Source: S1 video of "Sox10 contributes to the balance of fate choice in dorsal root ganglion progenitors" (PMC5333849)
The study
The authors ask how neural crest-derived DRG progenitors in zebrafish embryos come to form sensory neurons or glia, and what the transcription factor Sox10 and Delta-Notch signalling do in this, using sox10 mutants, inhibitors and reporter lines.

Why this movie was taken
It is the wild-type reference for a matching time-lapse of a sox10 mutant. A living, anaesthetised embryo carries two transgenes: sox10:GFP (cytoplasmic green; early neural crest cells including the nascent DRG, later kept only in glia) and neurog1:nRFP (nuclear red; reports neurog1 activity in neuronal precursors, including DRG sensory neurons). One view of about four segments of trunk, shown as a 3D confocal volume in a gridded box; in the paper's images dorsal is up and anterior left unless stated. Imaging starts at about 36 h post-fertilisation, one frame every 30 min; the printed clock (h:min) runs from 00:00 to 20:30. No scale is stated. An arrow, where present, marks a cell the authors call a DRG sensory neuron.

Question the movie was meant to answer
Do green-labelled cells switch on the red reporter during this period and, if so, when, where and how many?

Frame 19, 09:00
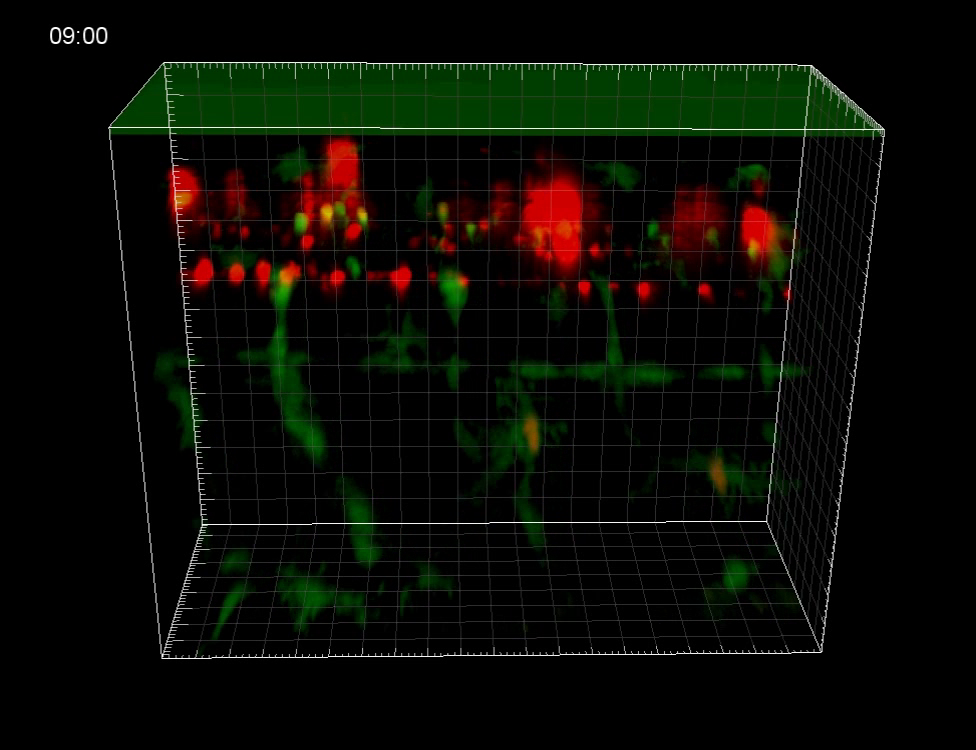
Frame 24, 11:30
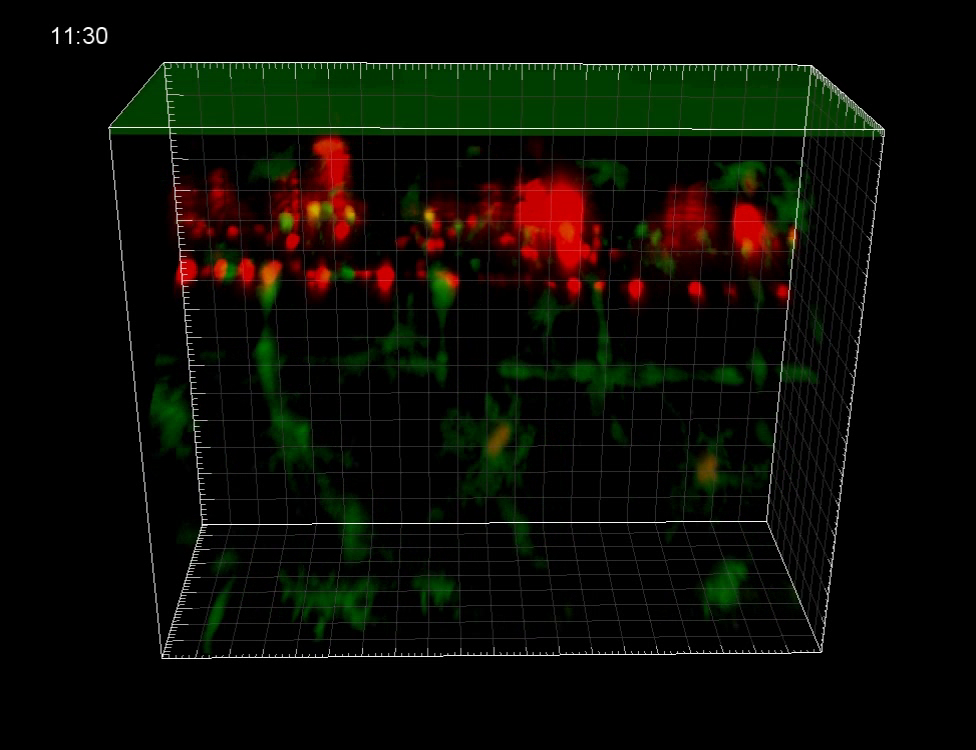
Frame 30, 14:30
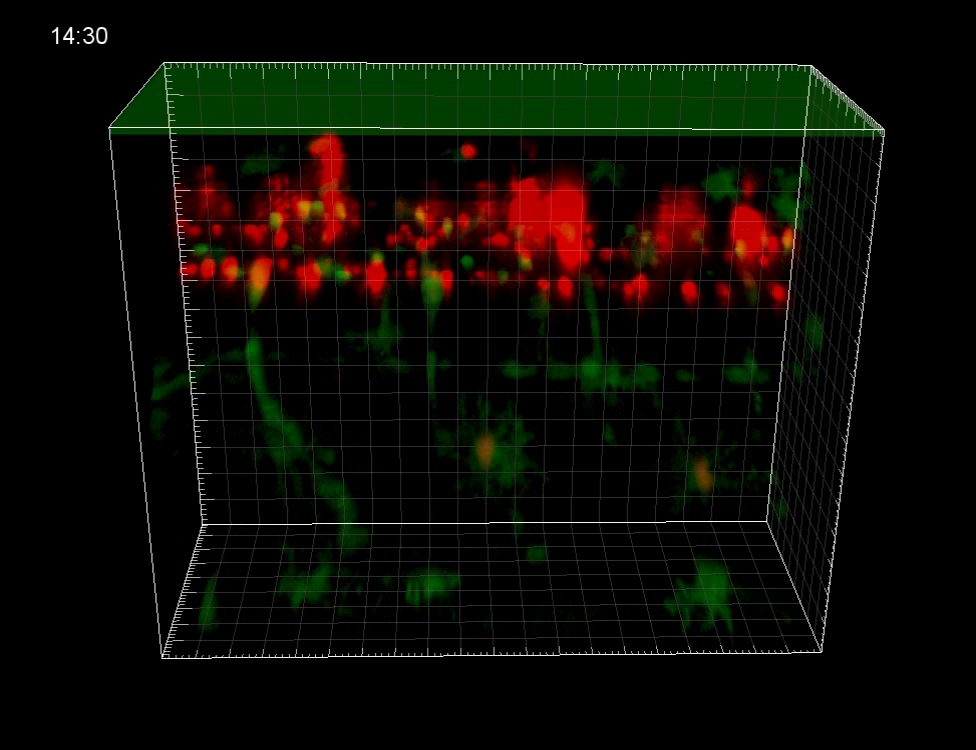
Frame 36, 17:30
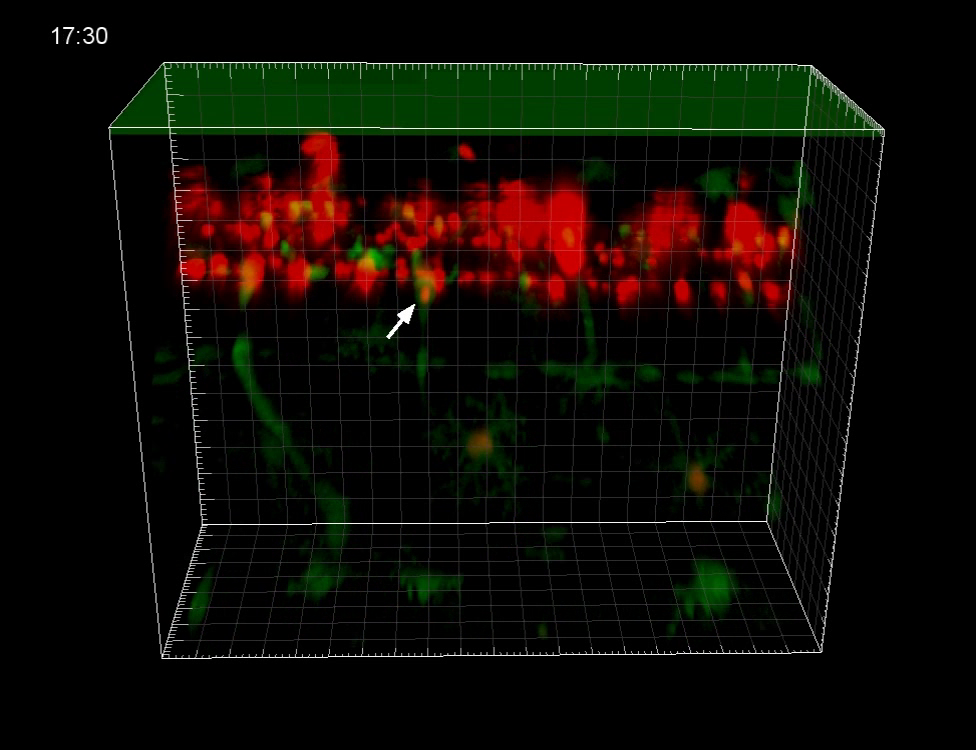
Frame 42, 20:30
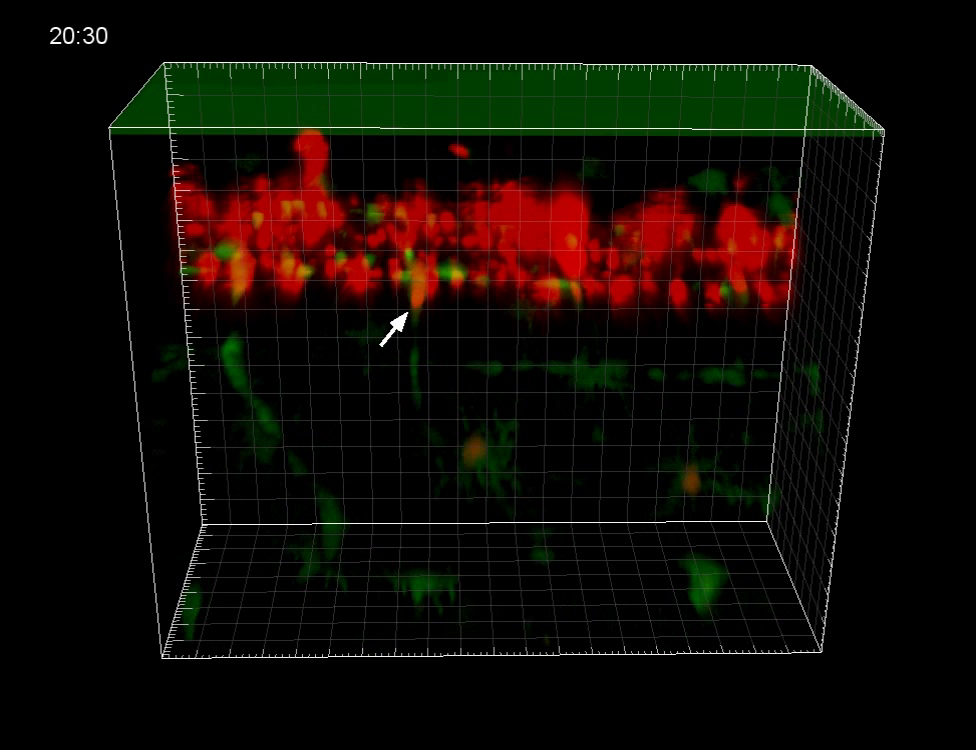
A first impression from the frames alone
The second ganglion extends dorsal and ventral processes before its neurogenic nucleus is detectable. Seen in frames: the compact wedge draws out a thin ventral strand at about 12:30-13:00 and a GFP extension dorsally past the cord row at about 13:00-14:00. The nRFP inside its body is only faint from 14:00 and resolvable by 14:30. Established knowledge: DRG sensory neurons are pseudounipolar/bipolar, with a central axon to the dorsal cord and a peripheral one. Inference: the cell may already be building central and peripheral processes when reporter first becomes visible, so nRFP onset would be a late readout of commitment. The strands could instead be glial processes or cells moving along the nerve.

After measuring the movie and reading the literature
One ganglion sprouts before its neuron reporter shows
In one young sensory ganglion of a living zebrafish embryo, a thin upward process appears about two hours before a red reporter of neuron identity becomes visible, which may simply reflect how slowly the red protein builds up.

First, what is missing. The claim needs the process to belong to the cell that turns red, and it needs neurog1 timed without protein delay. Neither can be tested here: green fills all ganglion cells, the view is a projection, and the red protein is slow. It also needs repeats, and there are none: 1 of 1 scorable wild-type ganglion, 1 of 3 wedges examined, 0 of 4 mutant ganglia.

In that one ganglion the order is real. For 22 frames nothing green lies above the wedge (0.5 +/- 0.7 grey levels). A process then leaves its upper-left corner, reaching 10% of its later brightness at 12:00 and half at 14:30. Red in the lower body stays at background until 14:00 and then climbs. The far side of the neighbouring cord nucleus stays flat through frame 36, so the red is not symmetric glare. The lead is 1.5-2.5 h (pictures). The ventral strand is weaker: it peaks at 12:30-13:00, fades by 14:30, and follows a taper and streak present from the first frame.

My preferred reading is a young neuron starting its central process at about 48 hpf while its red protein is still too scarce to see. Ganglia in the authors' fixed wild-type embryos already hold Hu-positive neurons at 48 hpf, 3 of 3 shown, and earlier live imaging saw dorsal growth cones at 48-56 hpf from neurons already marked by a neurogenin GFP (PMC5397050).

Evidence against it: the best-fitting growth curve starts red 1.3 h after the process, so protein maturation, unmeasured here, must fill the gap. The process begins in a lobe apart from the later red body, and glia grow with these axons (PMC6362287). Nor are protrusions proof of neuronal fate: mutant cells carry hairs that come and go, and the third wild-type wedge makes a brief hook without a separable red nucleus. The first wedge is hidden by cord nuclei.

The source paper shows stills of this movie, compact wedge at 11:30 and strand at 14:00, without comment; the passages and figures read say nothing of outgrowth versus reporter. What remains new is a timing detail in one ganglion. It warns that visible nuclear RFP may lag behind shape change, but does not show late commitment. A membrane label in single cells with a faster neurog1 readout would decide.

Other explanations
1. Process of another sox10+ cell in the wedge, such as satellite glia (about 28%). FOR: separate upper-left lobe; other green cells pass at f37-39; sox10+ glia extend together with the pioneer axon at first (PMC6362287). AGAINST: it stays attached and never separates as a cell. Cannot be tested with cytoplasmic GFP in a projection.
2. Motile protrusion of an uncommitted progenitor, including true outgrowth before neurog1 activity (about 18%). FOR: transient hairs in baz1 before red; small spike in S1 frame 1; the third S1 wedge makes a short upper-left hook at about f16-22 with no separable red nucleus in its body through f42. AGAINST: those are brief; this process lasts and thickens.
3. Projection or display artefact (about 4%). AGAINST: 22 flat frames, then smooth growth.
For the ventral strand, cells on the nerve are at least as likely as a peripheral axon: a streak was there at frame 1 and the link fades by f30.

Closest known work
PMC5397050 (opened in passages), nearest: ngn1:egfp time-lapse from 48 hpf; newly specified DRG neurons send transient filopodia ventrally, then dorsally, and a dorsal growth cone forms at 48-56 hpf. Same: age and dorsal growth. Differs: its neurons are already reporter-positive when processes form; here nRFP is not yet visible. 
PMC6362287 (opened in passages): axon and sox10+ glia extend together, axon arrives first; reporter onset not timed in the passages read. 
PMC3438120 (opened in passages): neurod reporters rise at 40-52 hpf; process timing not in passages read. 
PMC6489353 and PMC9207214: search results only, not opened. 
Left as new: only the order of visible process and visible nRFP in one ganglion.

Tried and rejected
Axis kymograph: contaminated by cord nuclei and the horizontal green band. Red over the upper body: rises from about f23, but overlaps the adjacent cord nucleus, so true weak red there before f29 is not excluded. My earlier use of an exponential back-projection as evidence that red began with the process: withdrawn, as a quadratic fits better. Ventral strand as a new axon: fails the sustained-onset test. S1 first wedge: hidden by cord nuclei. S1 third wedge: no lasting dorsal process and no separable red body nucleus. S2 as replicate: mixed order; frames 15, 22-24 and 40 shifted or misregistered and tracking jumps. Seven searches (32 include them) found no paper timing outgrowth against neurog1 reporter onset in their titles or openings.

